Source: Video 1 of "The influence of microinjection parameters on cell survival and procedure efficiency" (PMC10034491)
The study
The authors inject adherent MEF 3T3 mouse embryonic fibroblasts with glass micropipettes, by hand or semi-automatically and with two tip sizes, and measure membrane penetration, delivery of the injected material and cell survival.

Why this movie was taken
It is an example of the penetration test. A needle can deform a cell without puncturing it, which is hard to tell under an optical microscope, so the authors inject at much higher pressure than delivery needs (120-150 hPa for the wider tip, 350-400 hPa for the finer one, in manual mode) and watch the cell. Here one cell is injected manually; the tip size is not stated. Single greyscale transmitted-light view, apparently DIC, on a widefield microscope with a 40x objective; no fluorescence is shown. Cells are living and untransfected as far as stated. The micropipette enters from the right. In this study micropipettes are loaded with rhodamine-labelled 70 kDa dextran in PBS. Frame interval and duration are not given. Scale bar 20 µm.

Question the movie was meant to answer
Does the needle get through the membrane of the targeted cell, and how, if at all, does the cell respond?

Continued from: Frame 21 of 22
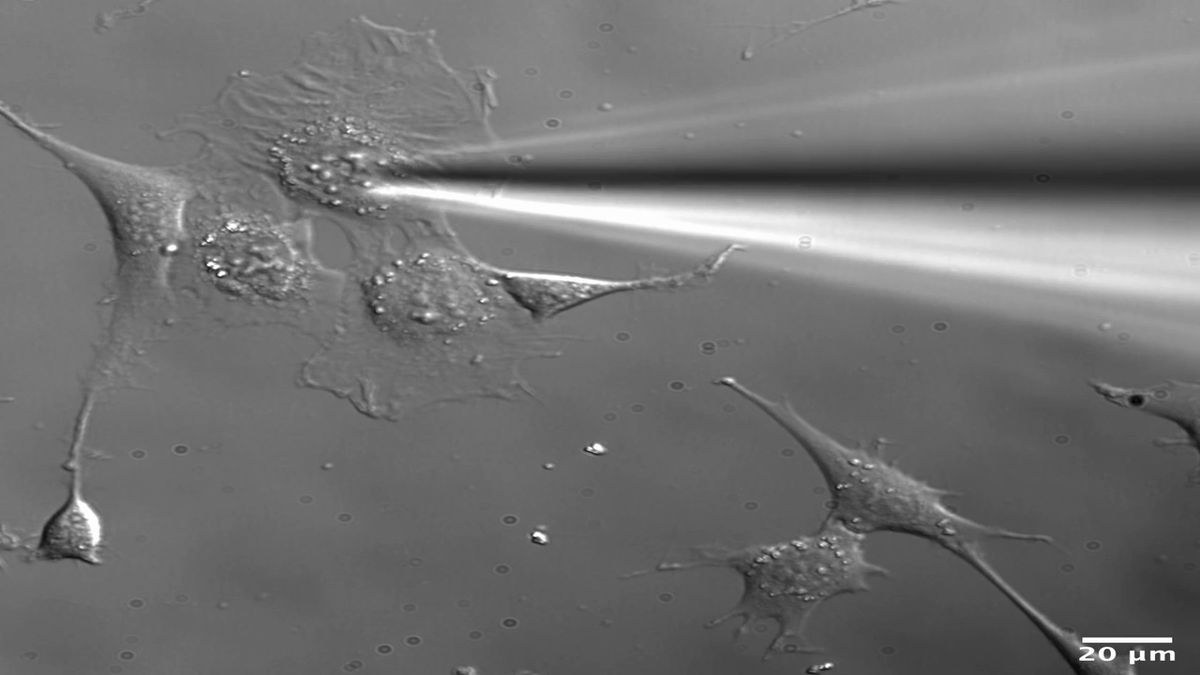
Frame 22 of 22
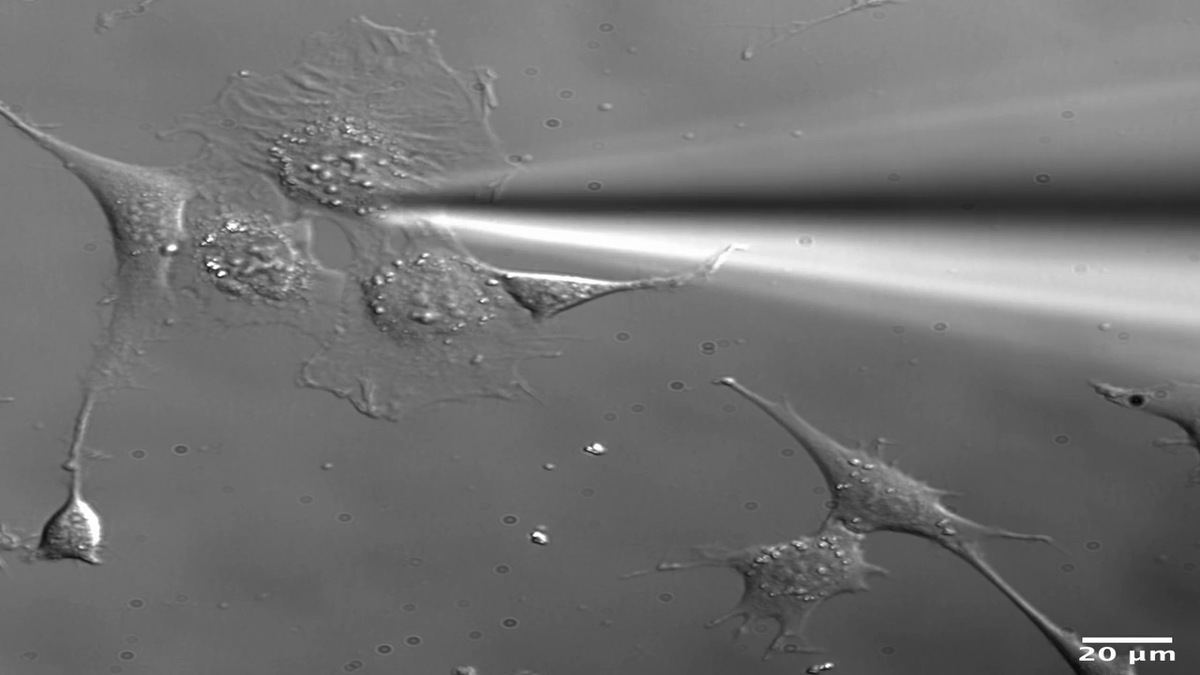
The targeted fibroblast is now almost certainly free of the needle: the tip slides about 6 µm sideways off the presumed nucleus to the edge of the granule ring, nearest the lower neighbour, and blurs further, yet the cell does not follow. A tip still lodged in membrane and cytoskeleton should have dragged granules or torn the cortex. This settles most of the doubt about separation in earlier notes.

The uncovered part of the cell keeps an intact granule ring, with no visible hole, bleb or outflow, and the ridges persist across the lamella, including beside the shaft. The glass is therefore not holding up the relief or, probably, plugging a large wound. The rounded bodies in the presumed nucleus are back near the positions they held before contact but remain far more distinct than they were then, even with the glass moved off them. Their change is thus lasting on this timescale and not an optical effect of the needle alone; fluid delivered into or around the nucleus could cause it.

Retained fluid behind a small or resealing hole remains the best explanation for the relief, though a contracted cortex is possible. Overall, the response confined to this cell makes penetration likely, but the movie shows neither the puncture, nor resealing, nor longer-term survival.

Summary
A spread fibroblast meets the needle with its plasma membrane and the actin cortex beneath, a layer that can indent before it breaks. Frame interval is unknown, so times are frame numbers. In frames 1-4 the targeted cell kept a flat lamella, with the tip over its presumed nucleus. By frame 6 the needle had come down and probably pressed on the cell. The first response came at frame 7: rounded bodies in the presumed nucleus abruptly became distinct and were pushed up to about 1.5 µm from the tip. From frame 8, with the needle still, ridges and furrows spread from the granule ring across the lamella, reaching the region near the margin around frames 10-13, when relief peaked. The likely cause is pressurised fluid entering and lifting the upper membrane between points held by cortex and adhesions.

The needle lifted from about frames 13-14 and moved about 6 µm sideways by frame 22 without dragging the cell. Relaxation began with the lift and slowed: the upper lamella lost about a third of its added relief by frame 18 and little more by frame 22. The bodies in the presumed nucleus returned almost to their original places but stayed distinct. The granule ring held, no blebs appeared, and neighbours stayed unchanged.

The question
The movie answers it partly. The needle probably penetrated: the cell's centre changed suddenly at frame 7, and relief then spread outward while the needle did not move. In other cells, fluid injected from a micropipette raises the surface with a delay that grows with distance (PMC13008352). The unchanged neighbours argue against a focus shift. Relief and altered nuclear contrast outlast needle withdrawal, so glass pressing on the cell does not explain them alone. The cell responded by ridging, probably from swelling, followed by partial relaxation, without visible lysis or retraction beyond a fraction of a micrometre at one margin corner.

Puncture itself is never seen, and mechanically or calcium-triggered cortical contraction could also spread and wrinkle a lamella. The frames cannot show whether the tip entered cytoplasm or nucleus, whether the membrane resealed, or whether the cell survived.

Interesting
First, the lamella folds into ridges instead of inflating smoothly. This could map where actin bundles and adhesions tether the membrane, or reflect contraction; one margin corner does tighten slightly. The ridging is clear, but its cause is uncertain. Injecting cells expressing LifeAct and paxillin reporters, with and without blebbistatin, while measuring height would separate these.

Second, the granule ring barely moves, by about 0.1 µm, while relief spreads outward past it. The perinuclear cytoskeleton may hold organelles as fluid percolates past, like a poroelastic gel. I am fairly sure of the observation and less of the mechanism. Particle tracking during timed injection, with microtubules, vimentin or actin disrupted in turn, would test it.

Third, the bodies in the presumed nucleus recoil elastically but keep their new contrast. They could be nucleoli revealed by altered chromatin or ions after nuclear injection, or organelles above the nucleus. The change is clear and precedes most of the ridging; its identity and cause are uncertain. Nuclear and nucleolar markers with co-injected dextran, plus low-pressure needle-contact controls, would test it.

